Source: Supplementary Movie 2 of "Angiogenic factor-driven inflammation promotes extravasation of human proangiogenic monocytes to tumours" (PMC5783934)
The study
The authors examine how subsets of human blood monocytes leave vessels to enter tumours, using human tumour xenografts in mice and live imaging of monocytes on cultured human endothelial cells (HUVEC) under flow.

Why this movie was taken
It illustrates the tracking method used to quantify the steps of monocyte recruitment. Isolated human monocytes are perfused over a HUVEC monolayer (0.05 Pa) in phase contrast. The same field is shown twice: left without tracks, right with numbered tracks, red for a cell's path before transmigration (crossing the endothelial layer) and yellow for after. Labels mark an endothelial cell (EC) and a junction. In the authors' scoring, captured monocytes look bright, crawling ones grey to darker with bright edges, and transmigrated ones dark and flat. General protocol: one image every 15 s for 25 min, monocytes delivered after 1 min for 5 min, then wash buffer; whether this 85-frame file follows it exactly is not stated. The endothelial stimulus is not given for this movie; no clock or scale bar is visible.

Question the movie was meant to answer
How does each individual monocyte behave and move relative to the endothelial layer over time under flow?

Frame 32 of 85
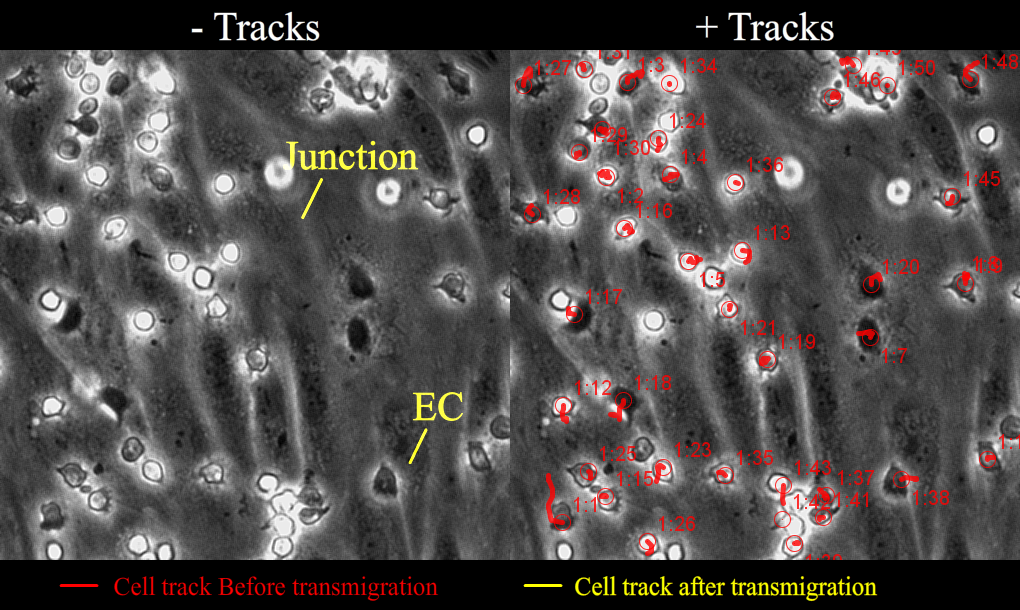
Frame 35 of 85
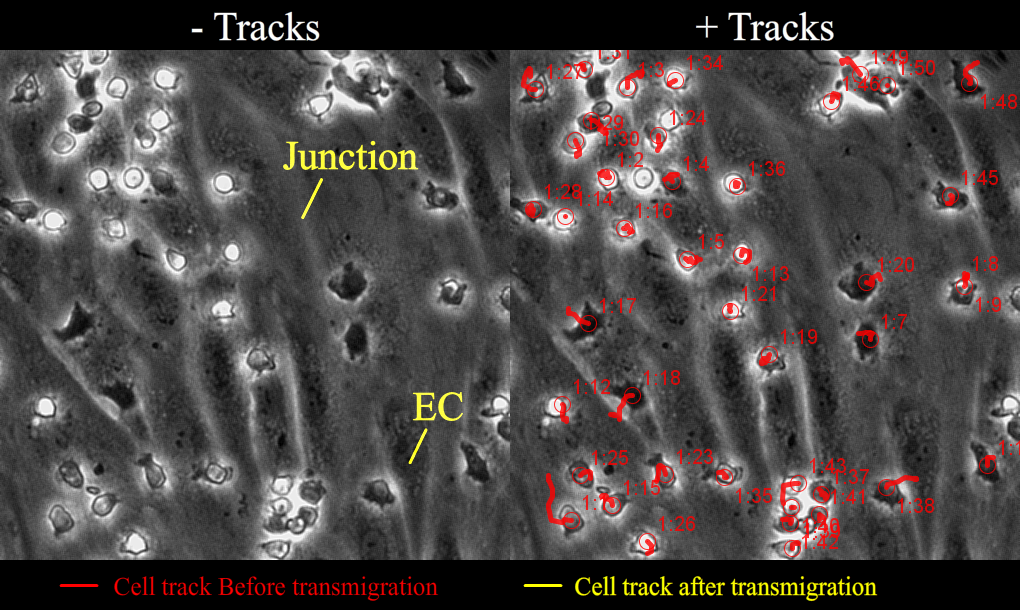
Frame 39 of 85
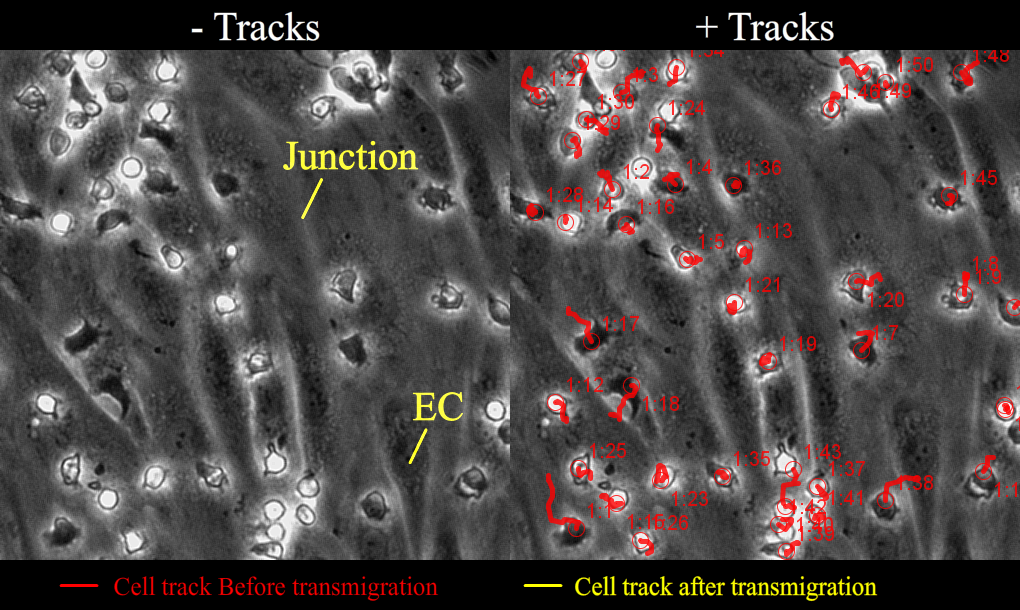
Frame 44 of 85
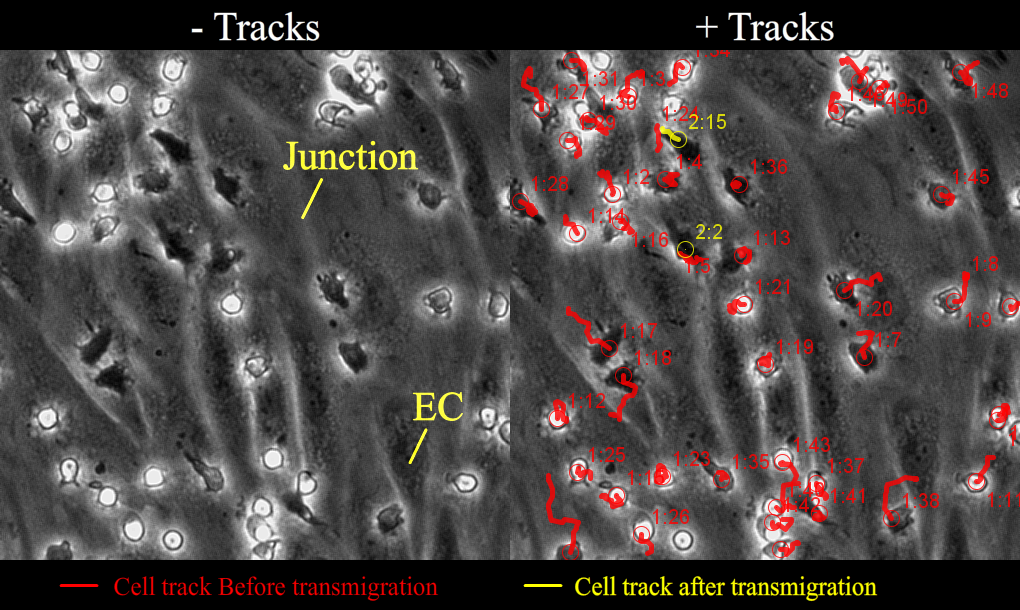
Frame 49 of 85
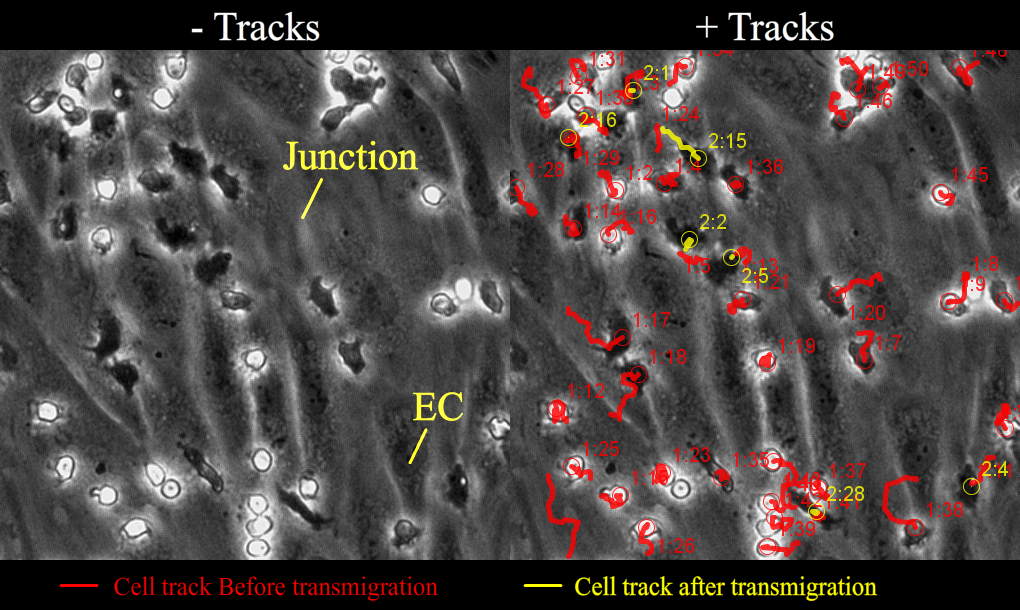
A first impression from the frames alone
Monocytes flatten, release and flatten again before committing to cross. Cell 20 goes dark and spread, rounds up brightly, darkens and pales again, then shrinks and is scored as crossed (2:9). Cell 17 is dark and flat for many frames, rounds up around frame 75, then flattens again uncrossed. Cell 8/9 shows a similar cycle. This resembles repeated attempts at entry, not a one-way series of capture, crawling and crossing. It also shows that darkness alone does not identify a crossed cell, which matters for the scoring method. Integrin cycling or failed probing at closed junctions are possible causes; neither is visible.

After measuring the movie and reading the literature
Some monocytes flatten and round up before crossing
In four human monocytes checked by eye on a cultured vessel lining, the cell became about as dark and flat as one that has already crossed and then rounded up brightly again; two of the four later crossed and two had not by the end of the movie.

The reversals are real, but this movie cannot say which side of the endothelium the cells are on. That would need depth or labelled junctions in the same field, and any cause, such as integrin cycling, is untested.

In the clean panel, four of four monocytes inspected closely go dark and flat and then round up brightly; they were picked, not sampled. Cell 20 does it twice, puts out and withdraws a dark foot, rounds up, and within two frames is dark and scored crossed. Its brightness over background runs +163, -62, +167, -39, +110, +166, then about -50. Cell 9 is fully dark only once before it crosses. Cells 7 and 17 reverse once and have not crossed by the end; for cell 17 the images show the rounding but the trace misses it, because the circle is off the body. Neighbours do not change together and the bodies can be followed, against focus change or swapped cells.

Across the field, 9 to 16 of 58 pre-crossing track segments show a reversal, depending on threshold, against 0 to 3 of 24 post-crossing ones. So most segments, 42 to 49, show none, and repeated cycling is rare (0 to 4 of 58). Tracks are fragments, part of the field is crowded, and the loosest threshold lies within background excursions.

For the whole-body dark phases, luminal spreading is the simplest account. In Movie 1, with labelled junctions, one monocyte flattens over an endothelial cell body, brightens near the junction, then goes dark. Movie 4 has one cycling cell; Movie 3 has none among the few followed. The dark foot beside a bright body, seen in three of four cells and withdrawn in two, is more suggestive of an aborted insertion, since completed crossings look alike, but a thin lamella on top would too.

The paper already describes crawling cells as 'grey to darker' with bright edges, and Supplementary Fig. 6a pictures a dark crawling cell that is bright again at crossing, without remark. Protrusion and retraction during crawling is stated as known in PMC6774396, which also images half-crossed cells. What is left is a live case with a rough count.

The useful point concerns scoring. Pre-crossing dark cells overlap crossed ones in darkness, although they are smaller and have more halo on average. Another group counts re-brightening as reverse crossing; here it occurs in cells never scored as crossed. Whether that affects their numbers is inference. Fast z-stacks with labelled junctions at the foot stage would decide.

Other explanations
1. Swap between neighbours: about 3% for the four inspected cells; higher for some of the 9-16 counted segments in the crowded cluster.
2. Focus or illumination: about 2%; adjacent cells and the endothelial nucleus are unchanged while one cell switches. The jumps at f10-11 and f22-23 precede these events.
3. Full crossing then reverse crossing in at least one cell: about 15%, best for cell 17 (dark over 30 frames). For: as dark as crossed cells; a 2026 study reads re-brightening this way. Against: authors kept it red; no junction label here.
4. Every cycle is a failed entry attempt (first reader's reading): about 10%. Against: the Movie 1 cell flattens away from junctions.
5. Response to flow or landing cells: about 10%; not tested.

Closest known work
Nearest: PMC6774396 (opened): says luminal crawling is coordinated protrusion and retraction while sampling for a site, and images fixed monocyte-like (THP-1) cells with a pseudopod below and a round body above the endothelium. Left as new: live sequences in primary monocytes where a dark state or foot is reversed before a later crossing (2 cells), and a rough count.
PMC10080102 (opened): neutrophils on HUVEC in phase contrast, with a separate luminal 'probing' class; crossed only when fully phase dark; re-brightening not followed.
PMC13403075 (opened): monocytes on HUVEC; crossed = phase-dark, reverse crossing = regained bright/gray look. Same signal, opposite reading.
PMC12523990 (opened): monocyte reverse crossing, sampled every 15 min.
PMC8437435 (abstract only): neutrophils cross under endothelial flaps.

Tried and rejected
Circle-centre intensity as the only readout: fails for cell 17 after f65. Area, depth and halo as markers of side: AUC only 0.64-0.72. Background points as a null: contaminated by passing cells. A cycle rate per cell: tracks too fragmented. Times in seconds: frame interval of this file unstated. Junction gaps in the main movie: no label. Seven abstract searches gave no paper counting such cycles in monocytes; this covers openly licensed abstracts only.

